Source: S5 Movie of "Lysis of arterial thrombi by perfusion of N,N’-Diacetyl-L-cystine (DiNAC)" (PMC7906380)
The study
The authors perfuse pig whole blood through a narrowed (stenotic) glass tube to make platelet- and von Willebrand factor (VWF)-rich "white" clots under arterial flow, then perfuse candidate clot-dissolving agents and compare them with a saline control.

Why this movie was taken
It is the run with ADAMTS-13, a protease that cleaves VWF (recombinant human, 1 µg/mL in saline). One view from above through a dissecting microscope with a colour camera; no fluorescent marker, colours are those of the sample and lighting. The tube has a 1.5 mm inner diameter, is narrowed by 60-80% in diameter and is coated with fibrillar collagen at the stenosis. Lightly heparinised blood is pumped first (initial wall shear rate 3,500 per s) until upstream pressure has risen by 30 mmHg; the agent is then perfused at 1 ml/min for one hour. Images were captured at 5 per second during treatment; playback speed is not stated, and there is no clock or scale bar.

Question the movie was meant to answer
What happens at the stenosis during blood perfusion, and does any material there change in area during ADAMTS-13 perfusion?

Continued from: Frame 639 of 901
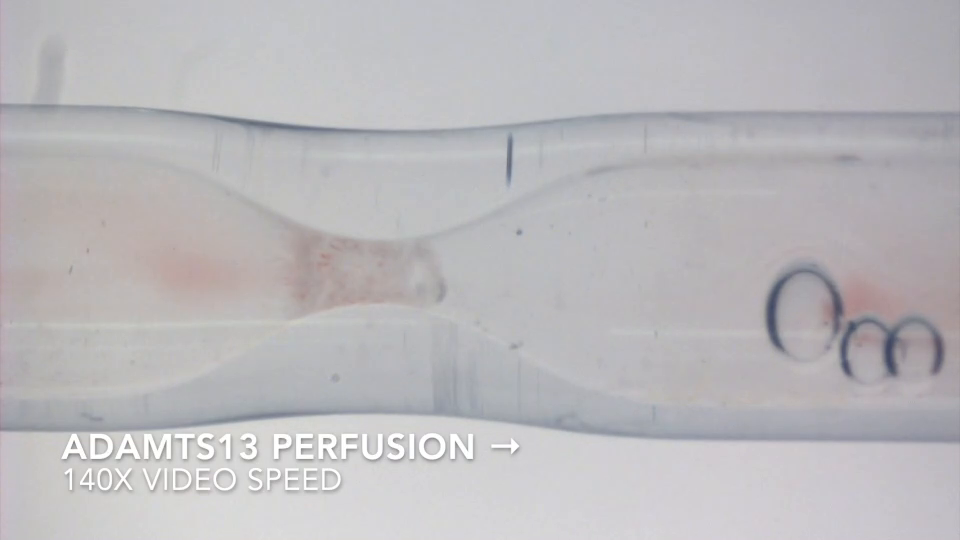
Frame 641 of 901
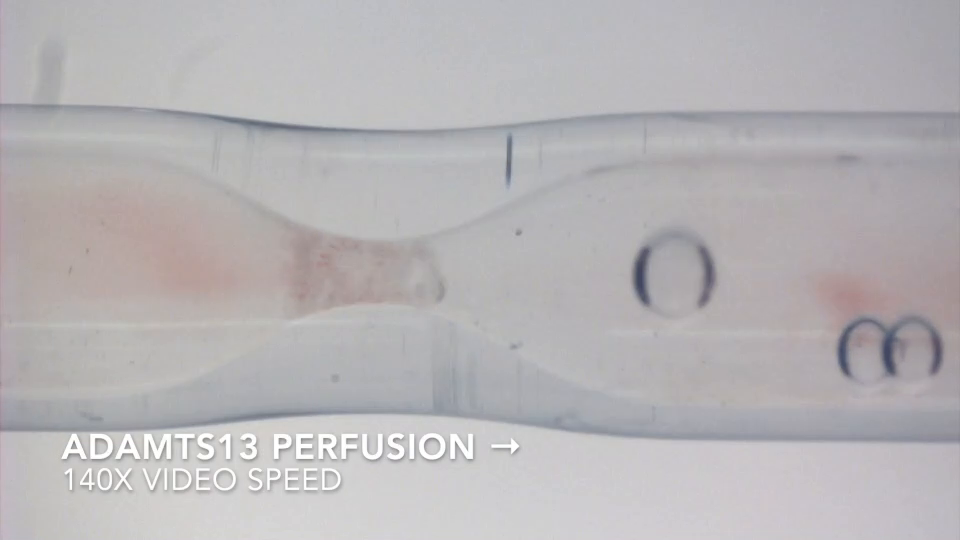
The platelet-rich clot is unchanged. Its upstream border, mottled reddish body and paler, notched tip keep their positions, so ADAMTS-13 has produced no visible loss of area.

The abrupt event is mechanical and involves gas. The largest ring disappears from beside the other two, and a rounder ring now sits nearer the throat and close to the midline. A bubble should not travel upstream against the flow unless flow briefly reverses or the tube slopes, so this may be a new bubble that has come past the clot while the old one was carried away; bubbles were seen in front of the clot earlier. A bubble floating at the top of the lumen would lie near the midline in this view from above. It is not clot material, and it is not evidence that the clot shed anything.

The red-cell patch beside the old bubble's position stays after the bubble has gone, so I was probably wrong that it depended on the bubble's shelter. These cells have more likely settled on the floor, where flow is slow. Upstream, the faint smear broadens slightly, so the residual red cells there are not yet exhausted.

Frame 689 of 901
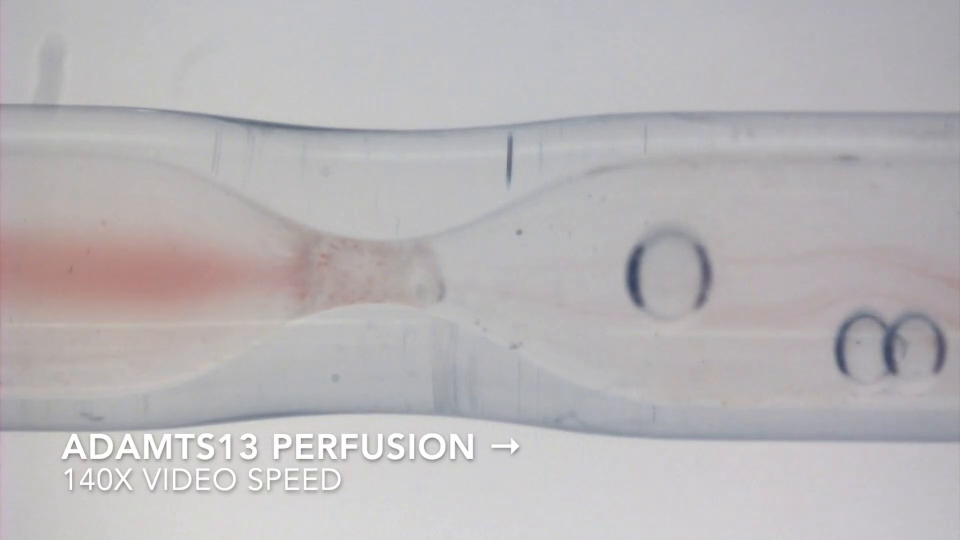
The platelet-rich clot still holds the throat and still lets fluid through, while a new supply of red cells builds up behind it. Its upstream border and notched tip keep their positions, so ADAMTS-13 has again produced no visible loss of area.

Upstream, the faint smear gathers into a dense midline streak that tapers into the clot. Red cells settling along the lowest line of a round tube would look like this from above, probably with more cells creeping in from the tubing. My earlier view that this supply was finally running low was therefore premature.

Only thin streams emerge downstream, strengthening and then fading while the streak stays dense. Probably most of these cells stay on the floor, and narrow gaps in or around the clot admit few. The streams' return supports the idea that the path had stayed open but lacked red cells to trace it. The downstream patch spreads and is carried away, so those cells were at most loosely settled.

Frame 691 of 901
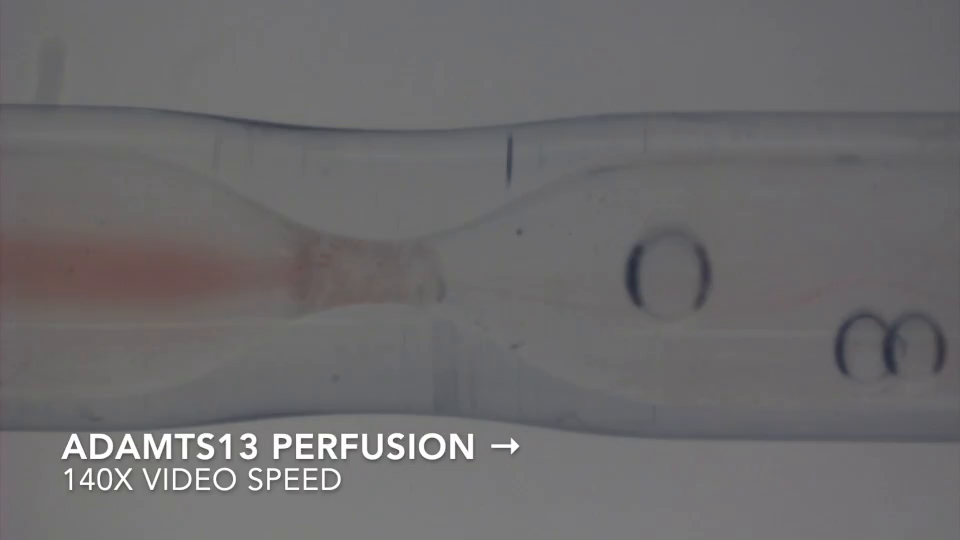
The platelet-rich clot did not visibly change. The whole scene darkens at once, including the empty background outside the tube, while the caption stays bright, so this is an imaging or editing change, like the single dim frame during the earlier refill, and not red cells returning or the clot becoming denser.

Through the dimming, the clot keeps its upstream border, reddish body and notched tip, and so shows no sign of having been dismantled by ADAMTS-13. The settled red-cell streak still tapers into it from upstream, and faint streams persist downstream, so the clot probably still lets some fluid through. The lower contrast makes fine mottling and thin streams harder to see, so their apparent weakening says nothing about clot loss or closure of the path.

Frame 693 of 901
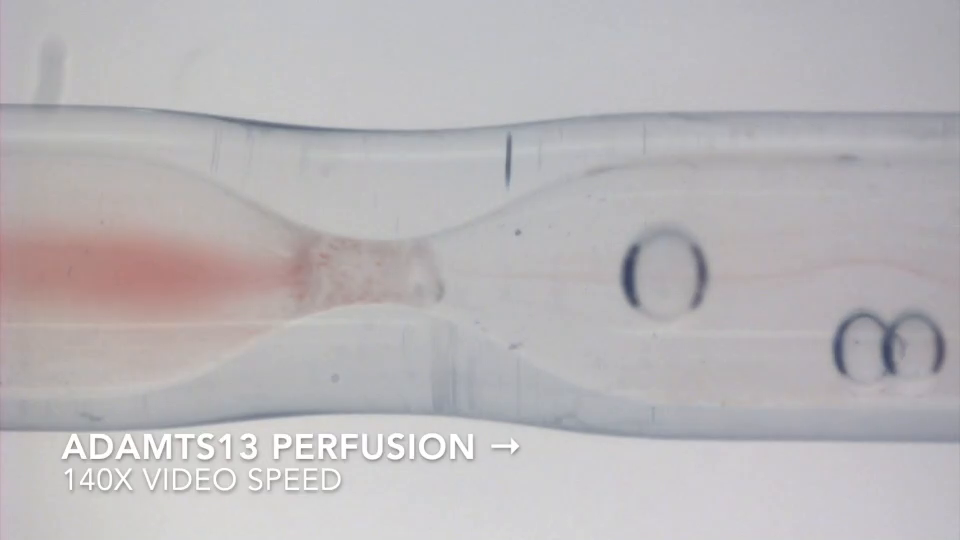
The platelet-rich clot still fills the throat and still lets some fluid through. Full contrast has returned, and its upstream border, mottled reddish body and paler, notched tip lie where they were before the dimming, so ADAMTS-13 has produced no visible loss of area.

The settled red cells upstream remain a dense midline streak tapering into the clot, while only a faint thread emerges beyond it. That thread now runs nearer the midline, across the large bubble's position, instead of dipping to one side of it. With the clot's outline unchanged, a small change in flow or in the gap feeding the thread is likelier than clot loss. So few red cells leaving such a dense supply still fits most of them lying in slow flow on the floor.

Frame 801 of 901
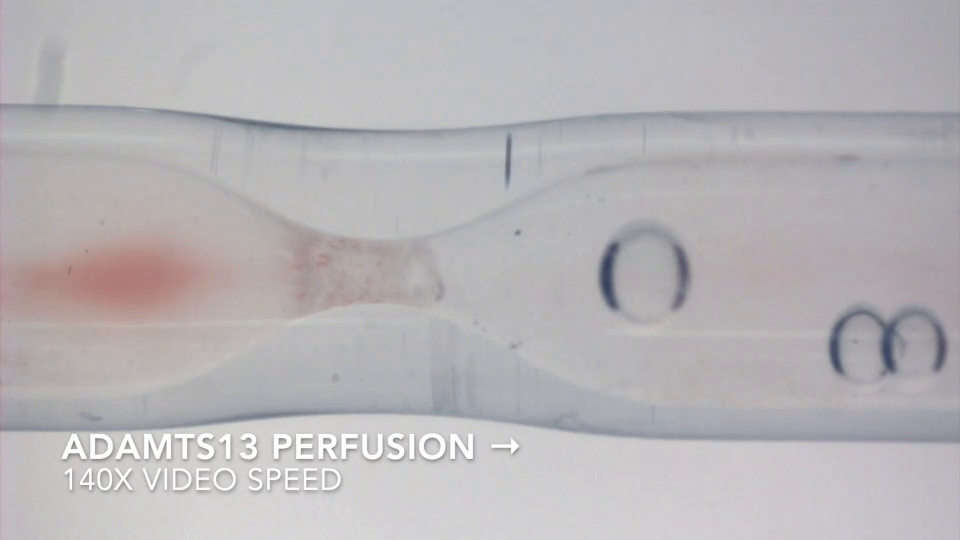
The platelet-rich clot keeps its upstream border and notched tip, so ADAMTS-13 still causes no visible loss of area. The change is in the red cells around it. The upstream streak thins and shortens unevenly, tapers briefly toward the clot again, and ends as an isolated oval with nearly clear fluid between it and the throat. Faster flow in the narrowing entrance has probably swept away the nearest cells, while those lying on the floor of the wider segment stay behind. The clot's body looks slightly paler with its outline unchanged, perhaps because a few loosely held red cells have washed out.

Downstream, the thread wavers and disappears early. A faint, diffuse red-cell haze later gathers near the midline beyond the large bubble, unconnected to any visible stream. Slow or briefly reversed flow could leave cells there; the bubble's slight drift upstream fits this but does not prove it. The bubble also enlarges slightly, as gas would. The thread's loss alone does not show that the path has closed.

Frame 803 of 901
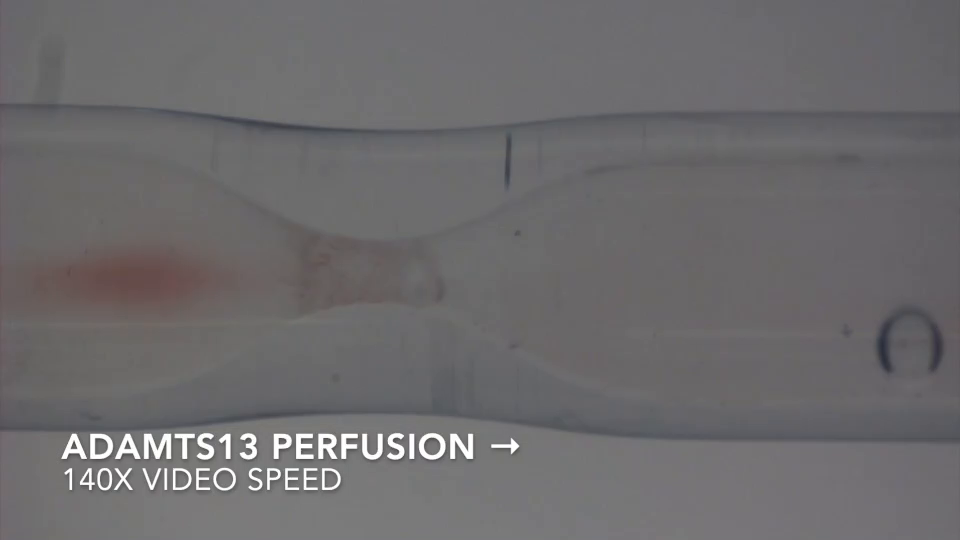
The platelet-rich clot stays in the throat while two of the three downstream bubbles disappear between these frames. The large one near the midline and one of the neighbouring pair are gone, probably carried downstream by a brief flow surge or handling, since gas would not dissolve that fast. Their loss is not embolisation. The small dark speck near the pair was already visible through the lost bubble, so it is probably fixed debris rather than newly shed clot.

The clot's upstream border and notched tip hold their positions, so ADAMTS-13 still causes no visible loss of area. The upstream oval of red cells also stays put, as expected of cells lying on the floor in slow flow, and it argues against a strong surge.

The whole scene darkens again, so the apparent loss of the downstream haze is uncertain. The clot's body also looks redder, making my earlier idea that its paling reflected red-cell washout less secure.

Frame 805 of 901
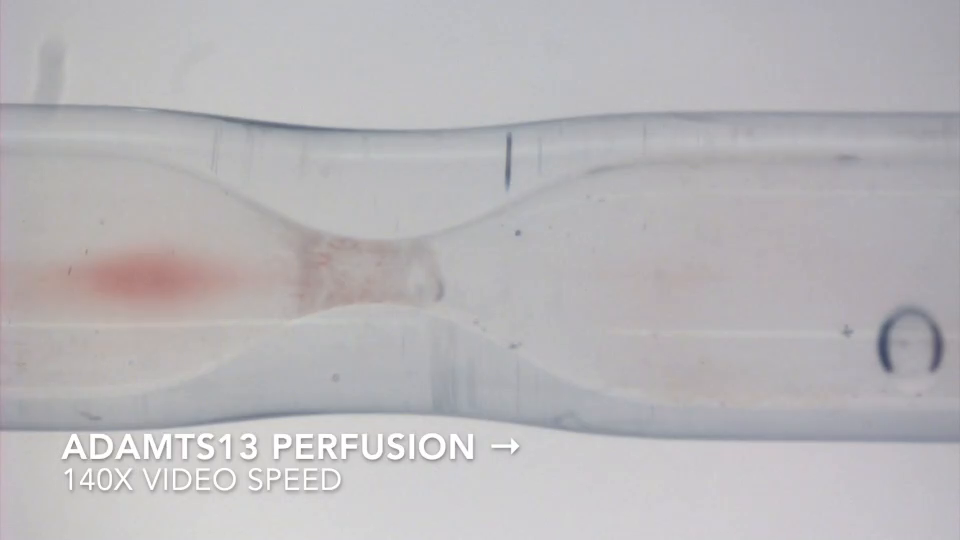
The platelet-rich clot did not visibly change. With normal brightness back, its upstream border, mottled body and notched tip lie where they were before the dimming, so ADAMTS-13 has still caused no visible loss of area. The body looks paler again, so its redder look in the last frame was probably an exposure effect and not red cells gathering in the clot.

The upstream oval of red cells stays in place, with a very faint tail toward the clot. This fits cells resting on the floor with only a few being drawn off; its slightly more compact look is within what the brightness change could produce.

A trace of red-cell haze is visible near the midline downstream, with another along one wall, so the haze had not wholly gone. The two bubbles remain absent, confirming that their loss was real, while the speck beside their old position has not moved, as expected of fixed debris. No new clot fragment appears downstream.

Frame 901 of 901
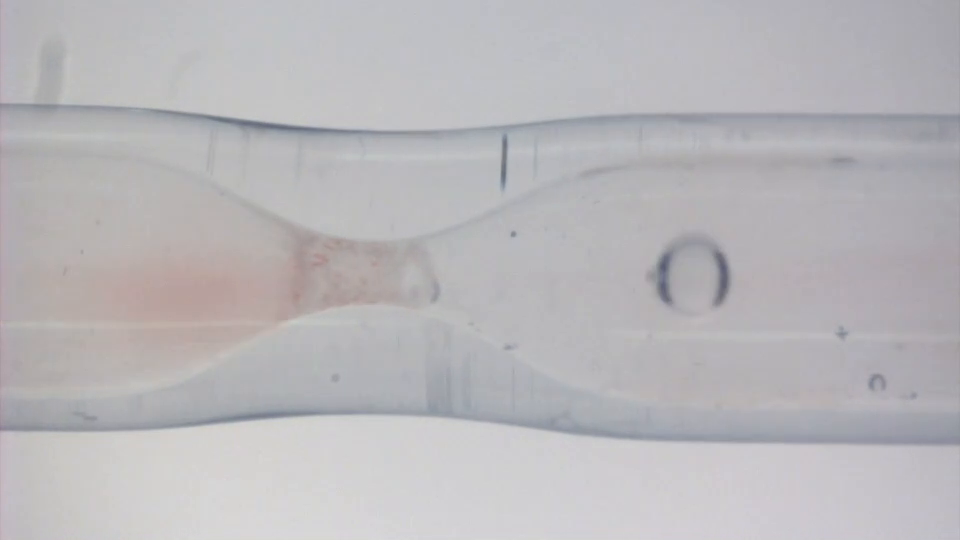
The platelet-rich clot ends the run still anchored in the throat. Its notched downstream edge lies within about 20 µm of where it was after the lobe and tuft went, so ADAMTS-13 has produced no further measurable loss of area. ADAMTS-13 cuts VWF only where A2 is unfolded, so packed VWF may be shielded, or platelet αIIbβ3 contacts may suffice. Weak action of the human enzyme on pig VWF is also possible, although the cleavage site is preserved in pigs [PMC3211078]. This run cannot separate these.

The upstream red-cell oval moves toward the clot and clears, so those cells were more mobile than I said. A dense new streak then enters from upstream, probably from the tubing, and streams and a brief red-cell haze emerge beyond the clot, showing that a path stays open. Fine red marks in the clot look clearer, perhaps cells caught in crevices.

A small grey spot appears downstream and stays put; a settled clot fragment is possible, but so is a tiny bubble. A large bubble appears near the midline, is replaced by a smaller one and goes. The wall bubble vanishes just after the red-cell surge, and another midline bubble appears only some 40 s later, so this is more likely a newly arrived bubble than the same one relocated.

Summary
At high shear, VWF on collagen is known to unfold and capture platelets, which activate and bind one another. ADAMTS-13 cuts unfolded VWF. Times are estimates: at 30 frames/s and 140×, one frame is about 4.7 s, so frames 117–901 span about 61 min, matching the one-hour treatment.

Blood filled an open throat at frame 3. By frame 117 (under 9 min), pale, probably platelet-rich tufts had merged into a lining around a narrowed channel. Red-cell-free bands crossed the throat briefly at about frames 89 and 125–127, probably gas or red-cell-poor fluid. The channel kept narrowing before blood was diluted from about frame 145, so the clot probably still grew after the label changed. Red cells then cleared in bursts, refilling repeatedly, and were mostly gone by frame 639 (about 41 min into treatment). A second tuft beyond the throat broke off or folded back around frames 203–211. A lobe of the clot's downstream edge detached at frames 399–411, and the grey wall tuft was swept away by frame 439 (about 22–25 min). The main clot then kept its outline to the end, while intermittent red-cell streams showed that fluid still passed. Ring-shaped bodies were probably gas bubbles, some arriving from upstream.

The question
Partly answered. The blood phase is clear: pale clot grew on the throat walls and narrowed the lumen (frames 3–117, probably to about 143). During ADAMTS-13 perfusion there was a small, local loss: the lobe (frames 399–411) took roughly 4% of the main clot's visible area, moving that part of the edge back about 80 µm, and the grey tuft went by frame 439. After that, with tube drift removed, the downstream edge stayed within about 20 µm from frame 503 to 879. Frames 117–253 are unreliable for area because blood hides or mimics clot edges, and the dimmed frames (249, 691, 803) show no clot change. A flat view misses thinning in depth. In the study's saline run the main clot also persists, and small downstream tufts vanish when gas passes the throat late in the run. Persistence here therefore looks like the control, and the losses cannot be credited to the enzyme from one run each.

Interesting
1. The lobe and tuft left within about 3 min of each other while the main clot stayed. Clot projecting downstream may be held by fewer or more exposed VWF tethers, or changing flow may have pulled it off; bubbles were seen in front of the clot around the tuft's loss but not before the lobe's. The losses are clear; the cause is unknown. Test: count such losses in repeated, bubble-free enzyme, saline and inactive-enzyme runs, with labelled VWF.

2. Clot seemed to fill the throat in this view, yet streams kept emerging by changing routes (frames 247–693, 901). Platelet-rich clots are described as porous [PMC6863762], but flow may use a few gaps and bypass the packed interior, limiting enzyme access. I am confident that fluid passed, but unsure of the route. Test: perfuse dye or beads and labelled ADAMTS-13, recording pressure and imaging in depth.

3. The clot body stayed reddish beside nearly clear fluid, while its downstream tip was paler (frames 639, 901). Red cells may be trapped in the body, with a platelet-richer tip, though thickness could also differ. I am moderately sure of retention and unsure of composition. Test: section and stain the clot for platelets, VWF, fibrin and red cells.

